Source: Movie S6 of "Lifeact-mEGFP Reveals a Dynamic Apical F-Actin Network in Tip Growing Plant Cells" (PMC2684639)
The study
The authors express Lifeact-mEGFP, a short yeast actin-binding peptide fused to a green fluorescent protein, in moss and in lily and tobacco pollen tubes. They test how well it reports actin in living cells and whether it affects growth.

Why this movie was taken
It is part of the drug tests of the probe. A Lilium formosanum (lily) pollen tube transiently expressing Lifeact-mEGFP (pollen-specific zmC13 promoter) was grown in standard medium, which was then replaced with medium containing 2 nM Latrunculin B, an actin-depolymerising drug. Single panel, greyscale: brightness is Lifeact-mEGFP, which binds filamentous actin and also unpolymerised actin. Laser scanning confocal, apparently one optical plane near the middle of the tube; one frame every 3 s, 0 to 246 s (printed clock). Scale bar 10 µm. The tube tip is assumed to be the rounded end at the right. The exact time of drug addition relative to 0 s is not stated. Movie S5 is the matching DIC (transmitted light) series.

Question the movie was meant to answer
What happens, if anything, to the Lifeact-mEGFP signal and to the pollen tube during Latrunculin B treatment?

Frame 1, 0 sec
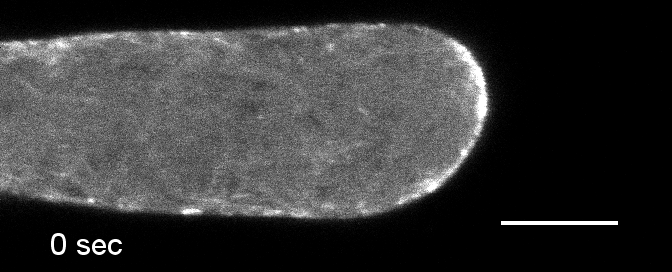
A lily pollen tube is a single cell that elongates only at its dome, where secretory vesicles fuse with the plasma membrane and deliver new wall material while turgor stretches it. In healthy lily tubes, actin bundles along the shank carry myosin-driven streaming, and a dense, fast-turning-over cortical fringe just behind the apex helps direct vesicles to the growth site. Latrunculin B binds actin monomers and keeps them from polymerising, so arrays that turn over fastest should fail first. In earlier work, nanomolar doses stopped growth while streaming continued.

Here the actin organisation already looks unlike that healthy pattern. Lifeact-mEGFP is concentrated in a thin cortical layer, roughly 1 µm thick, over the extreme apex, strongest on one side of the dome and weaker along the other flank. No distinct subapical fringe stands out, and the shank holds only faint strands and short bright patches along its cortex. The rest of the cytoplasm carries an even signal, which probably includes probe that is unbound or on monomeric actin. The drug may therefore already be acting, but since the time of addition is unknown and this is one optical plane, a natural variation remains possible. Whether the tube is growing cannot be judged from one frame.

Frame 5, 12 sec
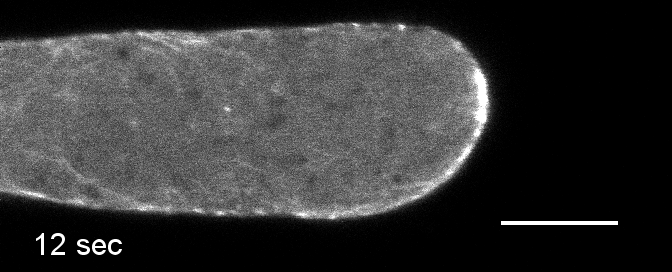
The tube is elongating hardly at all, while its actin is still being rearranged. The apex moves no more than about 0.2 µm in 12 s, whereas healthy lily tubes typically advance 1 µm or more in that time. Growth therefore looks nearly stopped, although lily growth also oscillates and a short slow phase could look the same.

The apical cortical actin persists but shifts: the layer thins on the flank where it was strong, stays bright at the extreme apex, and becomes more continuous along the opposite flank. Fine strands briefly reach inward from it. Some filament assembly probably continues, consistent with a low dose that only partly depletes polymerisable actin.

In the shank, curved and branching strands come and go between 3-s frames, so bundles survive there. Cytoplasmic motion probably sweeps them through the thin optical plane, though turnover could contribute. Probe-excluding bodies, probably organelles, also change position, suggesting that streaming continues.

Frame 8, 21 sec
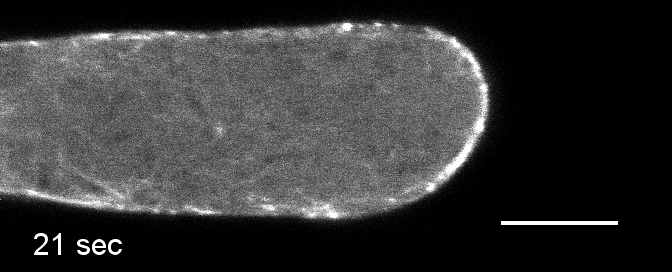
The apical actin is spreading out along the cortex rather than simply disappearing. The dense Lifeact-mEGFP cap at the extreme apex thins over these 9 s, while the flank that had lost signal by 12 s regains it, first as a separate patch and then as part of a nearly continuous layer around the dome. This reversal argues against steady one-way loss and suggests that filaments are still assembling locally, although sliding along the membrane or small shifts through the optical plane could contribute. The drug has probably not removed all the polymerisable actin.

The apex makes no measurable advance, so slow growth now extends over 21 s. A cortical layer rich in actin is therefore present without detectable elongation, and no distinct subapical fringe has formed.

In the shank, a curved bundle near the cortex becomes prominent and then loses definition, and probe-excluding bodies keep changing position, consistent with continued streaming. Bright cortical patches behind the dome may be short filament aggregates or bundles seen end-on.

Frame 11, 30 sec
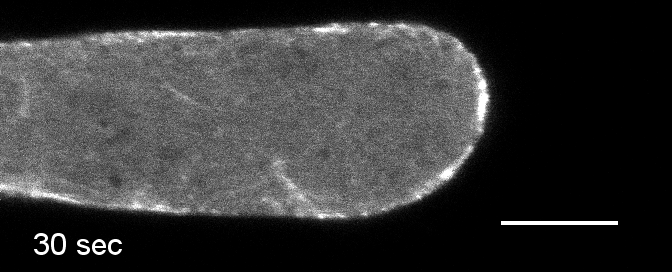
The apical actin gathers again at the extreme apex, so the nearly continuous layer seen at 21 s was short-lived. Lifeact-mEGFP still lines most of the dome at 24 s. One flank then weakens by 27 s, and by 30 s a short, dense patch sits at the very apex between thinner, beaded flanks. Local assembly and disassembly on a seconds scale, or sliding of filaments along the membrane, could produce this; the drug has not locked the cortex into a steady decline.

Just behind the dome, a bundle now projects about 5 µm from the cortex, inward and back toward the shank. It emerges where bright cortical patches lay earlier, appearing as a short, thick strand at 27 s and reaching farther by 30 s. That could be filament growth or bundling, but streaming may simply have swung an existing bundle into the optical plane.

The apex still makes no measurable advance, so this remodelling continues without detectable growth.

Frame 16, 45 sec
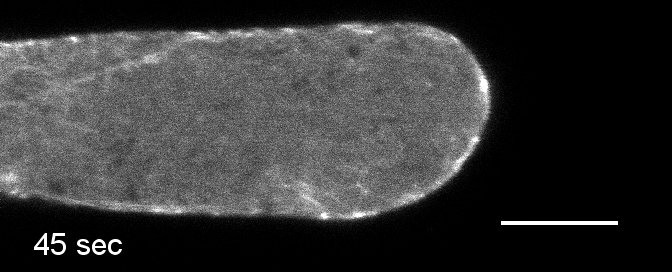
The apical actin thins again while bundles behind the dome keep rearranging. The dense Lifeact-mEGFP cap is still broad at 33 s, becomes beaded by 42 s, and at 45 s is down to a small bright spot near the apex on an otherwise thin cortical layer. Because earlier thinning reversed, this may be another fluctuation rather than the drug's cumulative effect.

The inward-projecting bundle stays attached at nearly the same cortical site throughout. Its inner part fades by 36 s, it lies closer to the cortex at 39 s, and a short oblique strand remains at 45 s. Swinging out of the plane, partial disassembly or both could explain this. The fixed base suggests a stable cortical anchor.

On the opposite shoulder, curved strands near the cortex are clear only at 39 s. In the shank, crossing filaments appear by 42 s, followed by a bundle over 10 µm long, so long filaments survive. The apex advances at most about 0.2 µm, so growth remains nearly stopped.

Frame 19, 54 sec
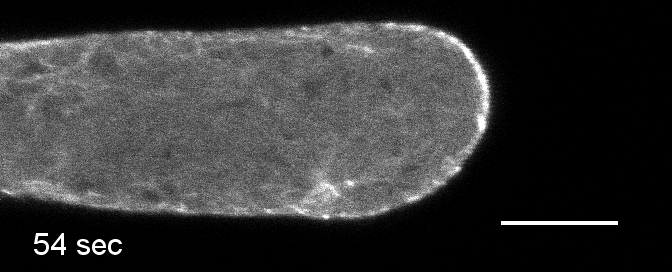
The tube rebuilds its apical actin, so the thinning at 45 s was another fluctuation and not cumulative loss to the drug. The remaining bright spot is joined by others around the apex at 48 s. By 54 s, Lifeact-mEGFP forms a dense, continuous cap from the extreme apex along one shoulder. The opposite flank briefly thickens into a beaded patch at 51 s, then thins. Local polymerisation probably contributes, though filaments may also slide along the cortex. The apex still makes no measurable advance.

Behind the dome, the anchored strand gives way to a small tangle at the same cortical site, perhaps as bundles fold or aggregate there. Short rods about 2 µm long appear deeper in the cytoplasm at 51 s and near the other shoulder at 54 s. These could be fragments or bundles crossing the plane.

The long shank bundle sharpens at 48 s but is gone from view by 51 s. Probe-excluding bodies move at about 0.2 µm/s, forward along one side and backward along the other, strengthening the case for ongoing streaming.

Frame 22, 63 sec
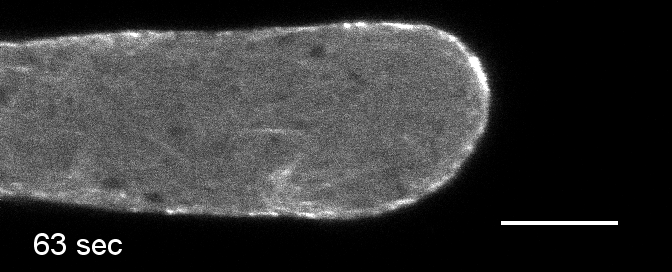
The bundle system behind the dome is reorganised and carried rearward, while apical actin thickens and then retracts toward one shoulder. At 57 s the tangle has opened into a strand running from the cortex toward the tip, about 8 µm long. By 60 s only bright segments remain along its path, and a diffuse clump about 2 µm across sits inward of the cortex. By 63 s the clump is a short oblique strand. This mass shifts back roughly 3.5 µm in 9 s (about 0.4 µm/s), a speed suggesting myosin-driven transport or drag by streaming. That weakens my earlier idea of a stable cortical anchor.

A longitudinal filament in the central cytoplasm, about 2 µm long at 57 s, spans nearly 6 µm at 63 s. It may have grown or tilted into the plane; either way, long filaments persist.

The Lifeact-mEGFP cap is densest at 57 s, then narrows to a short patch beside the apex, continuing the earlier fluctuations. The apex still does not measurably advance.

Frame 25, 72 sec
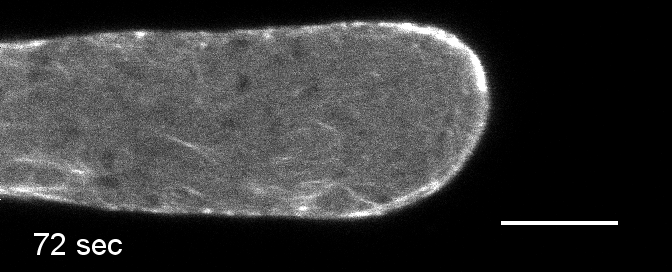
The actin network behind the dome changes from a compact clump to longer strands while the apical cap rebuilds on the same shoulder. The clump breaks into short segments by 66 s, with no clear further rearward shift, so the earlier transport was not sustained. By 69 s a bundle arches inward from the nearby cortex. At 72 s it forms a peaked loop about 6 µm long and 2.5 µm high, joined near its rear base by a second strand. Myosin pulling or streaming could bend a bundle held at both ends, but new bundling or entry into the plane is also possible.

Deeper in the shank, an oblique filament and a long bundle near the cortex become visible, so the drug has not eliminated long filaments. One probe-excluding body near the opposite cortex moves rearward at about 0.3 µm/s until 69 s and then stalls, while two near the cortex on the clump's side barely move, so transport is local and intermittent rather than a steady two-way flow.

Lifeact-mEGFP is beaded along the apical shoulder at 66 s, then forms a thick, continuous cap by 72 s. The apex makes no measurable advance, so this accumulation still does not accompany growth.

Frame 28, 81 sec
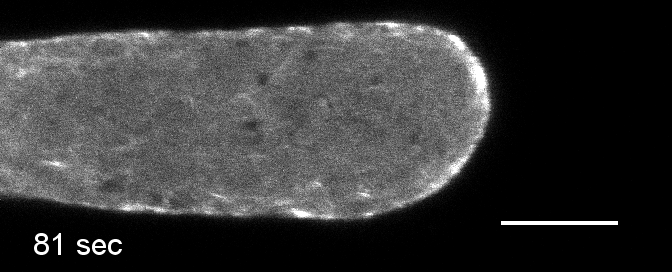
The long strands behind the dome and in the shank give way to short rods and patches. The peaked loop loosens into a faint mesh by 75 s. By 78 s a dense cortical patch with short trailing strands occupies its site, and by 81 s the patch remains with separate rods of about 1 µm. In the shank, the long bundle near the cortex is replaced by a 2 µm rod, while the central oblique filament brightens and then vanishes. Severing or disassembly with too little regrowth would fit Latrunculin B, but bundles tilting out of the plane would look similar, and earlier losses reversed.

The apical actin redistributes rather than declining: Lifeact-mEGFP strengthens on the opposite flank at 75 s, returns to the favoured shoulder at 78 s, then breaks into beads there while staying dense near the apex. The apex still makes no measurable advance.

One probe-excluding body moves forward about 0.8 µm between 78 and 81 s while others nearby barely move, so streaming probably continues, but unevenly.

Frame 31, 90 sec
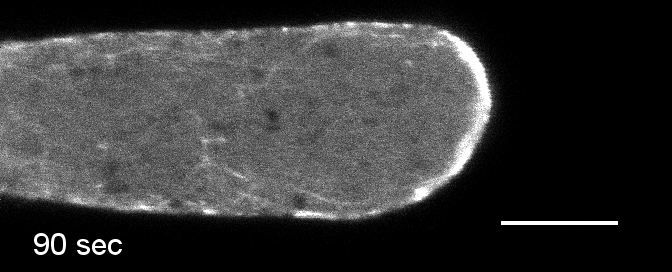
The tube reassembles a broad apical actin cap and connected strands in the shank, so the fragmentation at 78–81 s was not a permanent loss to the drug. Lifeact-mEGFP spreads past the apex along the beaded flank at 84 s. By 90 s it forms a dense layer across the apex, up to about 1.5 µm thick, ending in a bright patch on that shoulder. Enough polymerisable actin probably remains to assemble it locally, though filaments may also gather by sliding along the membrane. The apex still makes no measurable advance, so actin enrichment alone does not restore growth.

In the shank, short rods at 84–87 s give way by 90 s to a branched strand spanning about 8 µm. Bundling, regrowth or entry into the plane could produce it. The cortical patch behind the dome stays in place, so some cortical attachment may be stable after all.

Two probe-excluding bodies move forward at about 0.2 µm/s, while another near the cortex apparently moves rearward faster, consistent with continuing but disordered streaming.

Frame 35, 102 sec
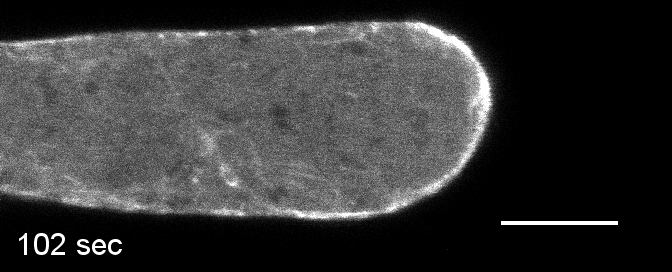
The tube thins its apical actin again while bundles in the shank curl, extend and then collapse. The broad cap at 90 s develops a weak zone at the extreme apex by 93–96 s, leaving denser Lifeact-mEGFP on either side. The zone refills by 99 s, and by 102 s a thinner layer lines most of the dome, with a small diffuse bulge inward at the apex. Local disassembly followed by reassembly or sliding would fit; lasting loss to the drug is not shown. The apex still does not advance.

In the shank, the branched strand curls at 93 s into a ring about 2 µm across with a tail. Compression of a bundle by myosin is one possible cause. By 96 s strands fan from a common junction, and at 99 s a bundle system spans about 10 µm toward the cortex. By 102 s mostly short clumps remain, through contraction, disassembly or loss from the plane.

A central probe-excluding body only jitters, with little net travel, so streaming looks weak there.

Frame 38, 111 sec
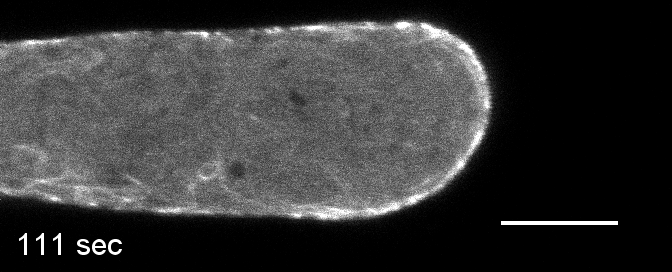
The shank actin curls into a closed ring, which then opens, while cytoplasmic transport picks up again. The clump left at 102 s becomes a ring about 2 µm across by 105 s, shrinks to an open hook at 108 s, and by 111 s is a small loop with strands toward the nearby cortex. Its interior is not darker than the cytoplasm, so a bundle bent by myosin seems likelier than actin coating a probe-excluding organelle. Farther back, bundles more than 10 µm long lie along the cortex at 108 s, then look like a looser mesh.

The central body that only jittered earlier now moves obliquely forward at about 0.2 µm/s. Another apparently travels rearward at about 0.4 µm/s, slowing near the loop. The weak streaming was therefore temporary.

At the dome, Lifeact-mEGFP thins at the extreme apex by 108 s while both shoulders stay dense, then a thin layer returns there as the shoulders become beaded. The apex still does not advance.

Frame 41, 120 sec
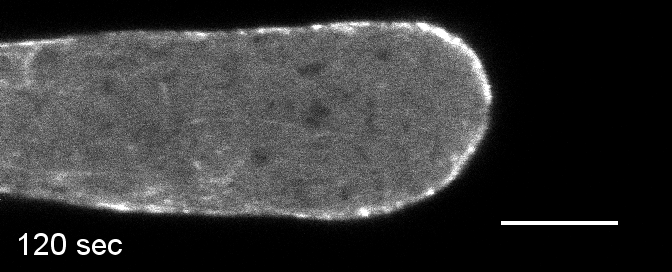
The shank's ring of actin breaks up while cytoplasm streams past it. The small loop opens into a hook by 114 s, with a strand trailing rearward to the cortex, becomes a clump at 117 s, and by 120 s is only faint, scattered pieces. Latrunculin B could leave such pieces too little monomer to regrow, although unbundling or tilting out of the plane would look similar.

Long filaments still appear elsewhere: at 117 s a bundle about 6 µm long slants inward and rearward from the opposite shoulder, then is lost from view.

Several probe-excluding bodies move forward together at about 0.25 µm/s, more coordinated than before, so streaming continues. The actin remnant hardly shifts along the tube, suggesting it is tethered rather than swept along.

At the dome, Lifeact-mEGFP splits into separate dense patches at 114 s. By 120 s it is concentrated from the opposite shoulder to the apex, while the flank on the loop's side becomes beaded. The apex still does not advance.

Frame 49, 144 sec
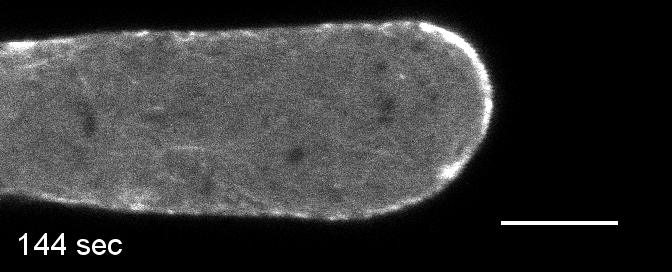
The tube builds a second dense actin domain on the flank that was beaded at 120 s, so its apical actin increases rather than merely changing place. The Lifeact-mEGFP layer there is thin until a small cluster appears at 132 s. The cluster thickens by 135 s, becomes a smooth band about 4 µm long at 141 s, then shrinks to a shorter patch by 144 s. The opposite shoulder, dense since about 60 s, stays dense meanwhile, and at 141 s the layer around the dome as a whole is about as bright, relative to the cytoplasm, as at any earlier time. This flank therefore did not gain filaments at the other's expense. Net polymerisation from remaining monomer seems likely, though filaments could also be drawn in from the adjoining cortex. The apex still does not measurably advance.

At 132 s, an oblique strand about 4 µm long reaches inward near the cluster, then is lost from view. In the shank, strands and a loose mesh leave mainly thin, short filaments by 144 s, sparser than earlier bundles but possibly just leaving the plane.

A probe-excluding body near the dome drifts forward at about 0.2 µm/s from 129 s, while others barely advance, so streaming continues but unevenly.

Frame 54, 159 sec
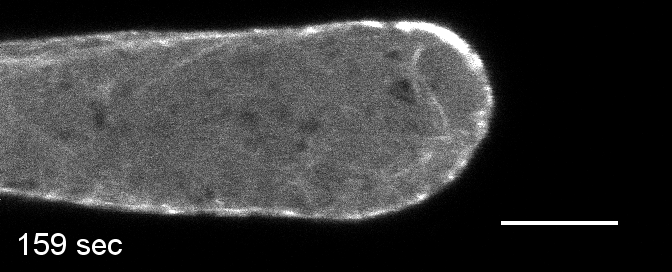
The second actin domain frays into the cytoplasm, and a long strand then appears across the apical region. The dense patch on the newer flank spreads inward at 147–150 s and by 153 s has loosened into short strands above a thinner cortical layer. An oblique strand about 4–5 µm long lies beside this mesh at 156 s and spans about 8 µm at 159 s, bending past a probe-excluding body. Released cortical filaments may be joining into a bundle, but gaining 3–4 µm in 3 s could equally mean that an existing one tilted into the plane. In healthy lily tubes long bundles usually stop short of the apex, so its position fits disturbed tip organisation.

The remaining Lifeact-mEGFP cap retreats from the apex onto the opposite shoulder, leaving the apex thinner and beaded. It still does not advance.

Long bundles line the shank cortex again at 159 s, so the sparse filaments at 144 s did not mark lasting loss. Probe-excluding bodies mostly creep or jitter, consistent with weak, uneven streaming.

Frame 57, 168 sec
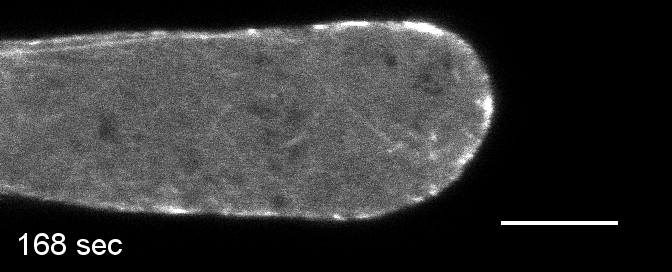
The tube dismantles, or loses from view, the long strand across its apical region, and the actin domain that had stayed dense on one shoulder for about 100 s collapses. By 162 s the strand is fainter and nearer the apex, while a short strand below it reaches the cortex. By 165 s both have given way to bright Lifeact-mEGFP spots just inside that flank, and at 168 s weaker spots lie near a fine oblique filament. Severing and local collapse would fit, as would bundles leaving the plane.

The dense cap on the opposite shoulder thins from 165 s and shrinks rearward, losing within a few seconds a layer present since about 60 s. Meanwhile a spot at the extreme apex grows into a patch about 2 µm long, probably through local assembly, possibly from monomer freed nearby. The apex still does not advance, so this new patch does not restart growth.

A cluster of probe-excluding bodies drifts forward at about 0.25 µm/s through the strand's former position, while a neighbour barely moves, so transport remains uneven. Long cortical bundles persist in the shank.

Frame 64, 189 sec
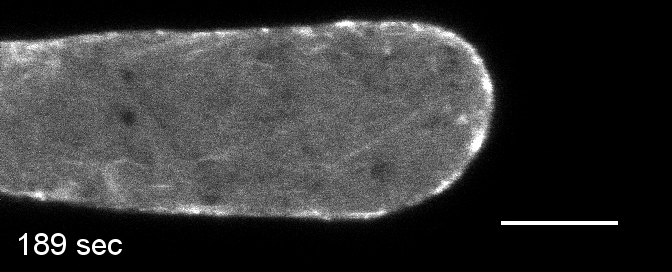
The tube rebuilds actin at its apex, and the dense patch then travels along the cortex onto one flank, yet the tube still does not measurably advance. The small apical patch becomes a smooth band by 174–180 s. By 183 s the Lifeact-mEGFP layer runs from one shoulder across the apex and is thickest just beyond it. The densest part keeps shifting the same way and lies about 4 µm from the apex by 189 s, a steady displacement of roughly 0.3 µm/s from 174 s, with a separate spot just inside the cortex. Filaments sliding along the membrane would fit such steady travel, as would a moving zone of assembly with loss behind it. The older cap on the opposite shoulder is only beaded by now.

In the apical cytoplasm, a strand about 4 µm long at 171 s is gone by 174 s, but a faint, straight one at least 10 µm long angles toward the apex at 189 s. It may have assembled or moved into the plane. Farther back, long cortical bundles give way in view to a diffuse mesh and curved strands.

Probe-excluding bodies come within about 2 µm of the dome's edge by 183–186 s, in cytoplasm that larger organelles normally do not enter. Behind the dome, one body moves forward at about 0.25 µm/s while another creeps at under 0.1 µm/s, so transport remains uneven.

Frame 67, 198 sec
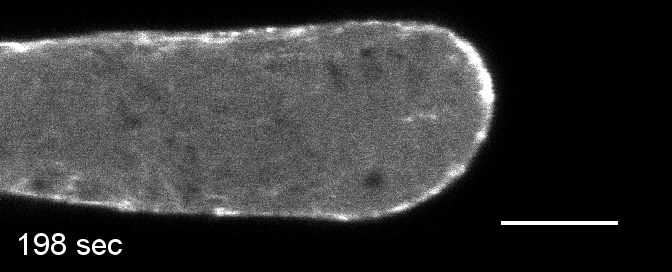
The tube shifts its densest apical actin back to the shoulder whose cap was beaded at 189 s. Lifeact-mEGFP fills in there by 192 s, and by 198 s a thick band runs from that shoulder to the extreme apex. The dense patch beyond the apex thins to a small spot on a weaker layer. Local assembly on one side with disassembly on the other would explain this, perhaps sharing a limited monomer pool, though sliding is possible. The apex still does not measurably advance.

The spot just inside the cortex moves about 1 µm rearward by 192 s. A short, curved strand lies there at 195 s, and a longitudinal one about 3 µm long lies deeper at 198 s. If these are one structure, it travels at roughly 0.3–0.4 µm/s, fitting the rearward central streaming known in lily tubes.

The long apical strand is gone from view by 192 s. In the shank, an oblique bundle about 8 µm long is clear only at 195 s, while cortical bundles persist. Probe-excluding bodies that can be followed make little net progress, so transport remains uneven.

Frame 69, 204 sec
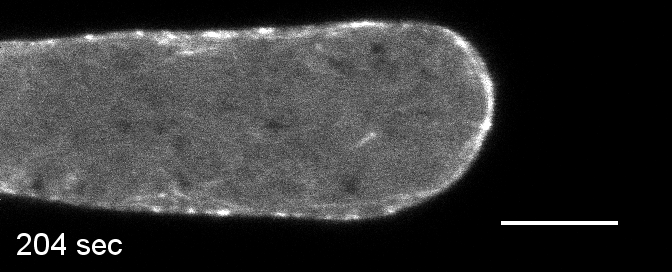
The tube spreads its apical actin into a thinner layer while the central cytoplasm carries filaments and organelles rearward. By 201 s the thick Lifeact-mEGFP band has smoothed and reaches just past the apex, with a separate dense band on the far flank. By 204 s the shoulder has weakened and the flank band has become diffuse, leaving the densest actin just beyond the apex. Turnover or sliding could cause this, and earlier thinning reversed, so it does not show lasting drug loss. The apex still does not advance.

The longitudinal strand becomes a beaded, oblique arc with a separate fragment ahead by 201 s, then a rod about 2 µm long. If continuous, it moves rearward at roughly 0.4–0.6 µm/s, perhaps breaking up on the way. Probe-excluding bodies centrally and near one flank also move rearward at about 0.3 µm/s, while one nearer the opposite cortex moves forward, strengthening the case for streaming over simple focus changes.

In the shank, strands lie just inside both cortices by 204 s, so bundles persist.

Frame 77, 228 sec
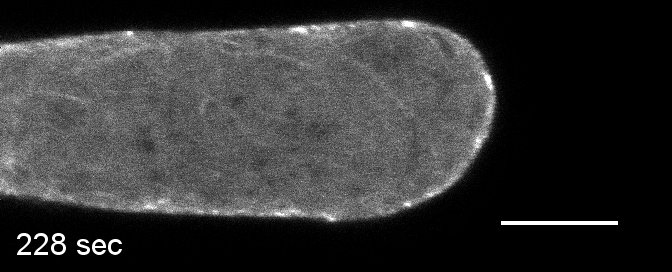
The tube's dense apical actin cap breaks up into a thin, patchy cortex, organelle transport slows, and long, faint filaments appear deep in the apical cytoplasm. Lifeact-mEGFP is a thick, smooth band around the apex at 207 s, has thinned by 210 s, is beaded along both flanks by 213–219 s, and is a thin layer with a denser shoulder at 225 s. At 228 s isolated spots dominate. The layer is about as weak as at 45 s but stays so for some 20 s, longer than then. Slower reassembly under Latrunculin B would fit, but earlier thinning reversed. The apex moves at most 0.2 µm in 24 s, so growth remains nearly stopped.

The central rod is lost by 207 s. At 216 s a faint arch spans roughly 15 µm across the tube, leaving separate oblique strands at 219 s; another faint arc follows the dome at 228 s. Their sudden appearance suggests bundles sweeping into the plane more than new growth.

In the shank, a hooked strand at 207 s loosens into mesh, then short rods. A nearby probe-excluding body creeps forward at only about 0.1 µm/s, and in the transmitted-light series of this tube (Movie S5) more of the shank cytoplasm stands still than before. In Arabidopsis tubes, 15 min in 3 nM Latrunculin B also slowed lipid droplets strongly (PMC10346980), but a slow spell unrelated to the drug cannot be excluded.

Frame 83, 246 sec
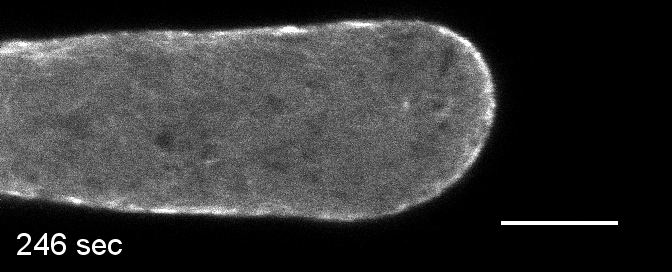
The tube's apical actin falls to its thinnest and then partly recovers. Isolated Lifeact-mEGFP spots persist on a layer that keeps weakening until 237 s, the lowest level of the recording. Dense clumps form at the apex and a thick shoulder band follows by 243 s, and a smoother, continuous layer of moderate density rounds the dome at 246 s. The long patchy spell is therefore reversible, and local assembly probably continues under Latrunculin B, though sliding could contribute.

The faint arc becomes a sharp oblique bundle about 12 µm long at 231 s; only its end near the far flank remains at 234 s. Such rapid loss suggests movement out of the plane, perhaps with severing. From 234 s a row of probe-excluding bodies lies about 1.5–3 µm inside the dome, in cytoplasm that larger organelles normally do not enter. A bright spot appears at 237 s and moves inward and rearward about 3 µm in 9 s, fitting rearward central transport. A shank organelle advances at about 0.3 µm/s until 234 s, then stalls.

The apex does not measurably advance in this interval. Over the recording it has crept forward by only about 0.5 µm, while apical actin waxed, waned and recovered to near its starting density without forming a subapical fringe, consistent with disturbed organisation rather than wholesale depolymerisation.

